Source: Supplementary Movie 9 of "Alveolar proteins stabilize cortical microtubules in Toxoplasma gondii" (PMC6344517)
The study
The authors study GAPM1a, a membrane protein of the alveoli (flattened vesicles beneath the parasite's plasma membrane). They fuse it to an auxin-inducible degron (AID), so that adding auxin (IAA) triggers its degradation, and compare parasites with and without IAA.

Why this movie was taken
It is the untreated (no IAA) half of a pair of live recordings of parasites growing inside a vacuole in human foreskin fibroblasts. The supplement gives the treatment; the frames carry no treatment label. Left panel: fluorescence, with GAPM1a-AID fused to mNeonGreen (green) and mTagRFP-T-tagged tubulin TubA1 (magenta). Right panel: the same field in transmitted light, showing the parasites and host cell. One frame every 7 min; the printed clock runs from 0 to 168 min (the supplement says around 150 min). Scale bar 5 µm. The paper is inconsistent about whether this movie accompanies its measurements of vacuole area or of parasite length.

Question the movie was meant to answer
How do the arrangement of parasites in the vacuole and the shape of individual parasites behave over time without IAA?

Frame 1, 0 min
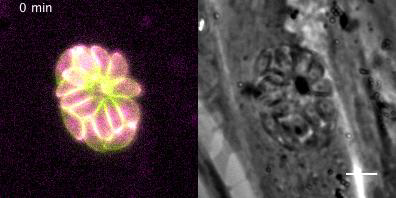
A vacuole of Toxoplasma tachyzoites is growing inside a fibroblast, with GAPM1a intact and the parasites in an ordered rosette. About fifteen plump, elongated cells are distinguishable, close to the 16 expected after four rounds of doubling, packed radially like petals with their narrower ends converging on a shared centre. In other work, such rosettes form because parasites divide by endodyogeny, building two daughters inside each mother, and sisters stay joined at their basal ends through a residual body while apical ends face outward (PMC5375643, PMC6372287).

Each parasite's shape comes from its pellicle: plasma membrane, flattened alveoli, and beneath them the subpellicular microtubules, which run from the apical end about two-thirds of the way back (PMC12421850). GAPM1a spans the alveolar membranes and is a candidate link between alveoli and microtubules. Here GAPM1a outlines each cell that can be resolved, although strong signal in both markers obscures some upper ones, and tubulin overlaps it along the sides. Tubulin is strong at several outer ends while GAPM1a dominates at the hub, which fits apical ends out and basal ends in.

Without IAA the degron should stay inactive, and the clear GAPM1a outlines agree. This is therefore the reference for the paired depletion movie: do cell shape and rosette order hold when GAPM1a is present? Diffuse tubulin fills the cell interiors, but I cannot resolve daughter buds, so the division stage remains uncertain.

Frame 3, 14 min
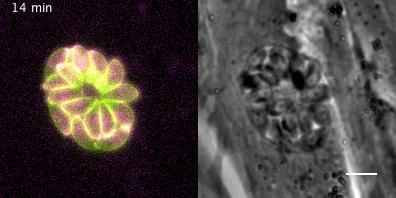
The parasites hold the rosette and their plump, tapered shapes over these 14 min, as expected if the alveoli and the microtubules beneath them still form an intact pellicle. Individual petals can be followed from the start, with no sign of division or of one breaking away, and GAPM1a still outlines each cell.

The main change is at the hub, where a small pocket poor in both markers becomes distinct by 7 min and clearer by 14 min, bordered by GAPM1a-rich basal ends. It could be vacuolar lumen or the residual body, which lacks alveoli, exposed as the basal ends shift slightly apart. However, the transmitted-light texture also changes, so a small focal shift or tilt of the rosette could reveal it without any real opening.

Tubulin signal falls by about a quarter across the vacuole, including the cell interiors, nearly all of it in the first 7 min. With shapes unchanged, microtubule loss is unlikely; a drop in one step followed by near-stability fits a change of focal plane better than steady bleaching.

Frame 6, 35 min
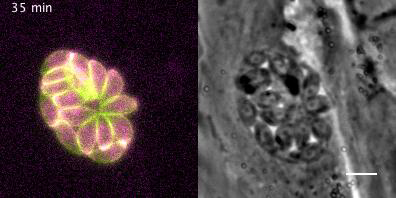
The rosette shifts as a connected group: individual parasites swing and slide past their neighbours while their basal ends stay gathered at the hub. At the upper left, a parasite that pointed outward at an angle at 28 min lies parallel to its neighbour by 35 min. Both were already separate cells, so this is rearrangement, not division. Such coordinated movement would fit basal tethering, although the connections themselves are not visible. The vacuole lengthens by about 1.7 µm, from roughly 19 to 21 µm, and its section gains about 6% in area. Parasite growth could do this, but rolling or unfolding of the rosette could contribute, as transmitted light now shows more parasite bodies sharply.

The marker-poor hub pocket persists in every frame but becomes smaller and flatter, so it is probably a real space whose visible section changes as the rosette tilts. GAPM1a still outlines smooth, plump cells, so the pellicle keeps individual shape while its neighbours move. Tubulin signal recovers by about a tenth and looks clearer inside several cells, which bleaching cannot do and a change of focus can. I still cannot resolve daughter buds.

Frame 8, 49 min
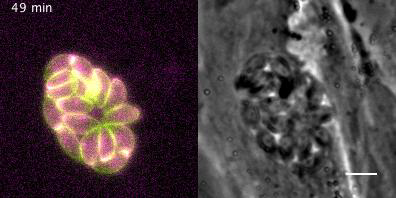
The rosette keeps rearranging as a connected unit inside a vacuole that is steadily enlarging. By 49 min the vacuole is about 3 µm longer than at 0 min and its section about 16% larger, with every frame so far slightly larger than the last. Growth of the parasites would produce such a trend; unfolding of the rosette could add to it, since transmitted-light focus is also changing.

The lower parasites move slightly farther from the hub than the upper ones. The hub pocket, flattened at 35 min, is round and distinct again by 42 min and persists at 49 min. This reversal supports a real space seen in changing section, without settling whether it is lumen or residual body. Below it, the GAPM1a-rich basal ends form a broader arc as the lower parasites look blunter. They could be loosening around the hub, but rolling out of their long-axis plane would look similar.

Above the hub, a compact patch bright in both markers coincides with a body darker than any parasite in transmitted light. It could be a tilted parasite, stacked pellicles or dense debris. Elsewhere GAPM1a still traces smooth, full contours, so individual shape holds while packing changes. No parasite visibly divides.

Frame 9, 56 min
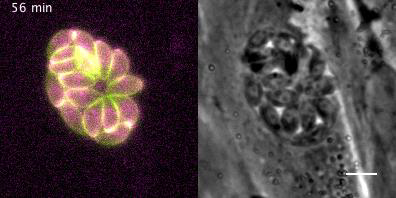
The rosette cannot be said to have changed over this step, because the picture stamped 56 min is the 42 min picture again, displaced by about 4 µm together with the host cell. Parasites, fine fluorescence grain and transmitted-light texture all match it.

The basal ends therefore look gathered at a tighter point, the lower parasites tapered and the vacuole slightly shorter only because an earlier moment is shown again. None of this is evidence that the parasites regrouped after 49 min, and it cannot separate loosening from tilting. The displacement is not migration of the vacuole either, since the surrounding host cell moves with it.

What can be carried forward is the arrangement at 49 min: basal ends in a broad arc below a round hub pocket, smooth GAPM1a contours on plump cells, and no visible division.

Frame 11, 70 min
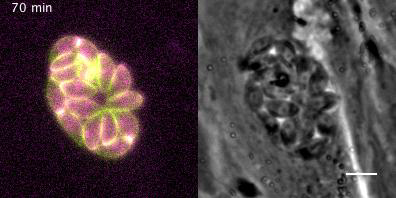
The rosette stays in its loosened arrangement, with the GAPM1a-rich basal ends of the lower parasites still spread in a broad arc about 2 µm below the hub pocket. The picture stamped 63 min is the 49 min picture again, so 70 min is the first new view since then. Compared with 49 min, the arc is at a similar distance and the vacuole hardly longer, so the arc marks one continuing loosened or tilted state, not a second opening. The arc stays poor in tubulin, as expected if microtubules stop short of the parasites' basal ends. The pocket's edge is less crisp.

The clearest new movement is in the dark body that accompanies the bright patch above the hub. It shifts by about 2 µm relative to the hub and becomes smaller and rounder with a paler centre, while the patch stays bright in both markers. A tilted parasite could look like this, and so could a loose dense body. GAPM1a still traces smooth, plump cells, so the pellicle holds their shape, and I see no division.

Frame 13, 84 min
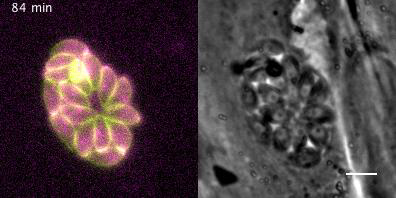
The rosette tightens and then loosens again while every parasite keeps its tapered shape. At 77 min the broad basal arc is gone and the parasites radiate evenly around a round hub pocket. By 84 min the pocket is narrow and elongated, and the GAPM1a-rich bases of the lower parasites again form an arc below it. The parasites do not scatter, which still fits flexible basal tethering. The vacuole changes shape with its packing: it is about 0.5 µm shorter and 1 µm wider at 77 min, then returns to its longer, narrower form by 84 min. Its section keeps enlarging throughout. A change of focus or tilt probably contributes, because the transmitted-light texture also changes strongly at 77 min.

Transmitted light shows single round bodies with darker centres in several parasites, probably nuclei, so nothing suggests late division, though early buds could be missed.

The patch bright in both markers is compact again and follows a round, dark body. An end-on parasite remains plausible, but a degenerating one could look similar.

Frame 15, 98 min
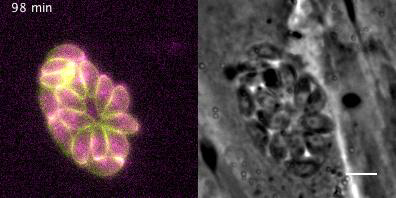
The rosette stays assembled while the bright body among its upper parasites moves independently of them. By 91 min this body spreads about 2 µm toward the neighbouring petals, and by 98 min it is compact and back on the other side, uncovering a tapered parasite with an intact GAPM1a outline. The dark body in transmitted light elongates and rounds up with it. This weakens my end-on-parasite reading, because a basally tethered parasite should not shuttle so freely. A loose, degenerating parasite or membrane remnant pushed around by its neighbours is more likely, although autofluorescent host material above or below the vacuole could also look bright in both channels.

The hub pocket remains elongated instead of rounding up again, with the GAPM1a-rich bases still gathered around it. The vacuole gains about 1 µm in length, and its section is now almost a quarter larger than at 0 min. An enlargement sustained this long points to growing parasites as well as unfolding. The other parasites stay plump, several with a single probable nucleus, so cell shape holds and I see no division.

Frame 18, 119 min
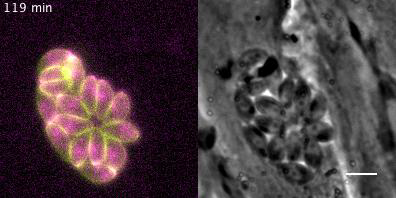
The rosette pulls into a more regular star as one upper parasite slides about 2 µm toward the hub. At 98 min this cell lay against the bright body; by 119 min it stands beside the next petal, its narrow GAPM1a-rich base pointing into the centre. The hub pocket, still elongated at 105 min, becomes compact by 112 min and small and round by 119 min, with bases converging from nearly all sides. My last note's elongation was therefore another passing state, as flexible tethering would allow.

The uppermost parasites do not follow, leaving a notch in the vacuole's outline, so they may form a second cluster with its own attachments. The bright body shifts away from the hub and its dark counterpart stretches and tilts between them, which fits soft, passively squeezed material, though its identity remains open.

GAPM1a still traces plump, tapered cells, so cell shape survives this repacking. Length changes by under 1 µm, and I see no division.

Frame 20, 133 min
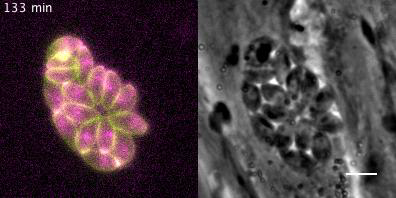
The upper parasites now look more like a small second cluster, supporting what I suggested at 119 min. The bright body moves about 2 µm away from their shared boundary, mostly by 126 min, and exposes a GAPM1a-rich, tubulin-poor seam. Two parasites lying side by side end against this seam, and a third, now clearer, flanks it from the other side. That pattern resembles the basal ends at the main hub, so the seam is probably a separate meeting point for their bases, although no tether is visible.

The dark counterpart goes from stretched to compact, with small dark granules beside it at 133 min. This again fits loose, deformable material such as a degenerating parasite, but does not prove it.

The main rosette keeps its hub pocket, and vacuole length is unchanged. GAPM1a still traces full contours, so cell shape holds. Tubulin looks more concentrated in the middle of several lower parasites; focus, a soluble pool or early buds could explain this, and I cannot resolve buds.

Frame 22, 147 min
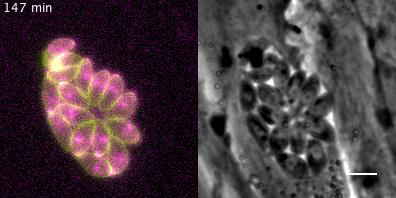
The upper cluster opens out as the parasite flanking its seam swings toward the main rosette. At 133 min this cell helped form a rounded cap; by 140 min it slopes down, and by 147 min it stands beside the rosette's petals, partly filling the notch, with a GAPM1a-rich streak running from its base toward the main hub. My second cluster is therefore less separate than I proposed, and the two groups may share a flexible basal connection. The topmost parasite now juts out as its own lobe, while the bright body and its dark counterpart lie near the vacuole's edge.

The hub widens and the basal arc returns, another reversible loosening.

Tubulin now forms one compact, roughly central patch in most parasites. Its presence in so many cells could reflect synchronous spindle or early bud assembly, common within a vacuole in other work, but focus or a soluble pool remains possible, and no daughter outlines are visible. GAPM1a still traces plump cells.

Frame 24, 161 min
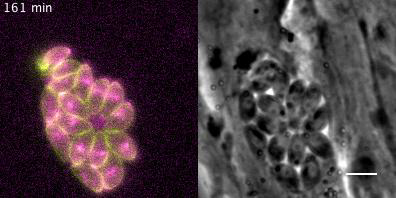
The hub gains tubulin as its pocket becomes round and about 2 µm wide. Tubulin signal there rises by nearly half from 147 min and now matches the average across the vacuole, while GAPM1a there falls to about a third of its average. That corrects my description of the pocket as poor in both markers. It favours a residual body, shared cytoplasm without a continuous layer of alveoli, over empty lumen, because out-of-focus haze should carry GAPM1a too. Tubulin could be accumulating, or a thicker part of the residual body may have come into the plane. The basal ends still gather around it as the lower parasites move away and the vacuole lengthens by about 1 µm, adding to a rise of about 7 µm since 0 min.

The bright body leaves the upper parasites by 154 min and sits against the outside of the cluster at 161 min, with its dark counterpart close by. It exposes two neighbouring parasites with complete GAPM1a outlines, so they were only obscured. Such free movement supports debris or a degenerating parasite. Other equally dark bodies in the host cell carry almost no signal in either channel, which makes ordinary host material less likely.

The compact tubulin patches persist in most parasites, which fits spindle or early bud assembly, but no daughter outlines appear. Each parasite keeps its plump, tapered shape.

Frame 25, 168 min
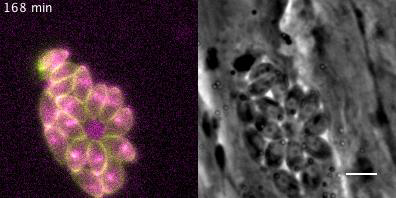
The parasites end the recording as an intact rosette, with their GAPM1a-rich basal ends still gathered around the hub, now open to roughly 3 µm. Tubulin at the hub rises further, to slightly above the vacuole average, with little GAPM1a, and in transmitted light the same place looks grey and granular, unlike the bright gaps between neighbouring parasites. This strengthens the residual-body reading: cytoplasm without a layer of alveoli, probably shared by the joined parasites. Its larger section could reflect flexing or tilt as easily as swelling, since the hub has repeatedly widened and narrowed.

The bright body stays against the outermost parasite with its dark counterpart nearby, its identity unresolved. The compact tubulin patches also persist, but no daughter outlines appear, so spindle or early bud assembly remains a guess.

Over the whole recording the vacuole lengthens from about 19 to 26 µm and its section grows by more than a third, while packing shifts and individual parasites stay plump and tapered, with complete GAPM1a outlines. The pellicle therefore keeps its shape through movement and enlargement; whether that depends on GAPM1a requires the depleted half of the pair.

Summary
*Toxoplasma* tachyzoites share a vacuole as a rosette. Each cell is shaped by its pellicle, where GAPM1a-bearing alveoli overlie microtubules. In other work, sisters are joined basally through a residual body (PMC5375643, PMC6372287). About 15 parasites are distinguishable early and 16 at the end, so the number is probably constant. I saw no division.

The vacuole enlarges steadily, from about 19 to 26 µm long and by more than a third in section area, with little change in width. Parasite growth probably contributes: lower petals look wider, about 3 rather than 2 µm, though focus could affect this. Unfolding and the protruding top parasite add length.

GAPM1a-rich basal ends stay gathered while the parasites shift around them, loosened at 49, 70 and 84 min and regrouped at 77 and 119 min. The pictures at 56 and 63 min repeat those at 42 and 49 min, so they show no reversal. The clock probably runs 14 min too long afterwards: 23 distinct frames give 154 min, matching the stated 150. An upper cluster opens between 133 and 147 min, and a dense bright body leaves the group by 161 min.

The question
Without IAA, the rosette changes its packing but keeps its basal organization, and individual parasites keep their shape. Radial order is visible at 0, 84, 119 and 168 min, and smooth, tapered contours are clear at 84, 133 and 168 min. I see no collapse, rounding or consistent shortening; the lower petals remain roughly 5 to 6 µm long in section.

The movie answers the descriptive question clearly for this one vacuole. It answers only partly for size, because tilt and focus limit measurements of length and area. GAPM1a signal declines gradually, probably by bleaching, although its outlines persist. In the paired IAA movie GAPM1a falls by about 80% by 70 min, against about 20% here, and parasites become rounder. That contrast supports a role in shape, but two vacuoles cannot establish it.

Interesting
First, the hub gains tubulin from 154 min, reaching the vacuole average by 161 min, while GAPM1a there stays low. It looks granular in transmitted light at 168 min. It is probably a residual body with cytoplasm shared among parasites. I am moderately confident; accumulation and a shift in the visible section remain alternatives. Photobleaching one parasite and watching neighbouring cells and the hub would test exchange; electron microscopy would show connections.

Second, compact tubulin patches appear in most parasites from about 140 min and persist. They could mark synchronous spindle or early bud assembly, but soluble tubulin or focus could look similar. Interior patches also appear in the IAA movie, so they are not special to this condition. My confidence is low. Markers for centrosomes and early buds such as IMC3, imaged in 3D for several more hours, would distinguish these.

Third, a body bright in both channels and dark in transmitted light moves among the upper parasites, then reaches the outside of the cluster by 161 min. It may be a degenerating parasite or debris. Other dark bodies in the host cell are not fluorescent, which weakens host autofluorescence. Its mobility is clear, its identity is not. A vacuole-membrane marker, a viability dye and unlabelled parasites as an autofluorescence control would help.

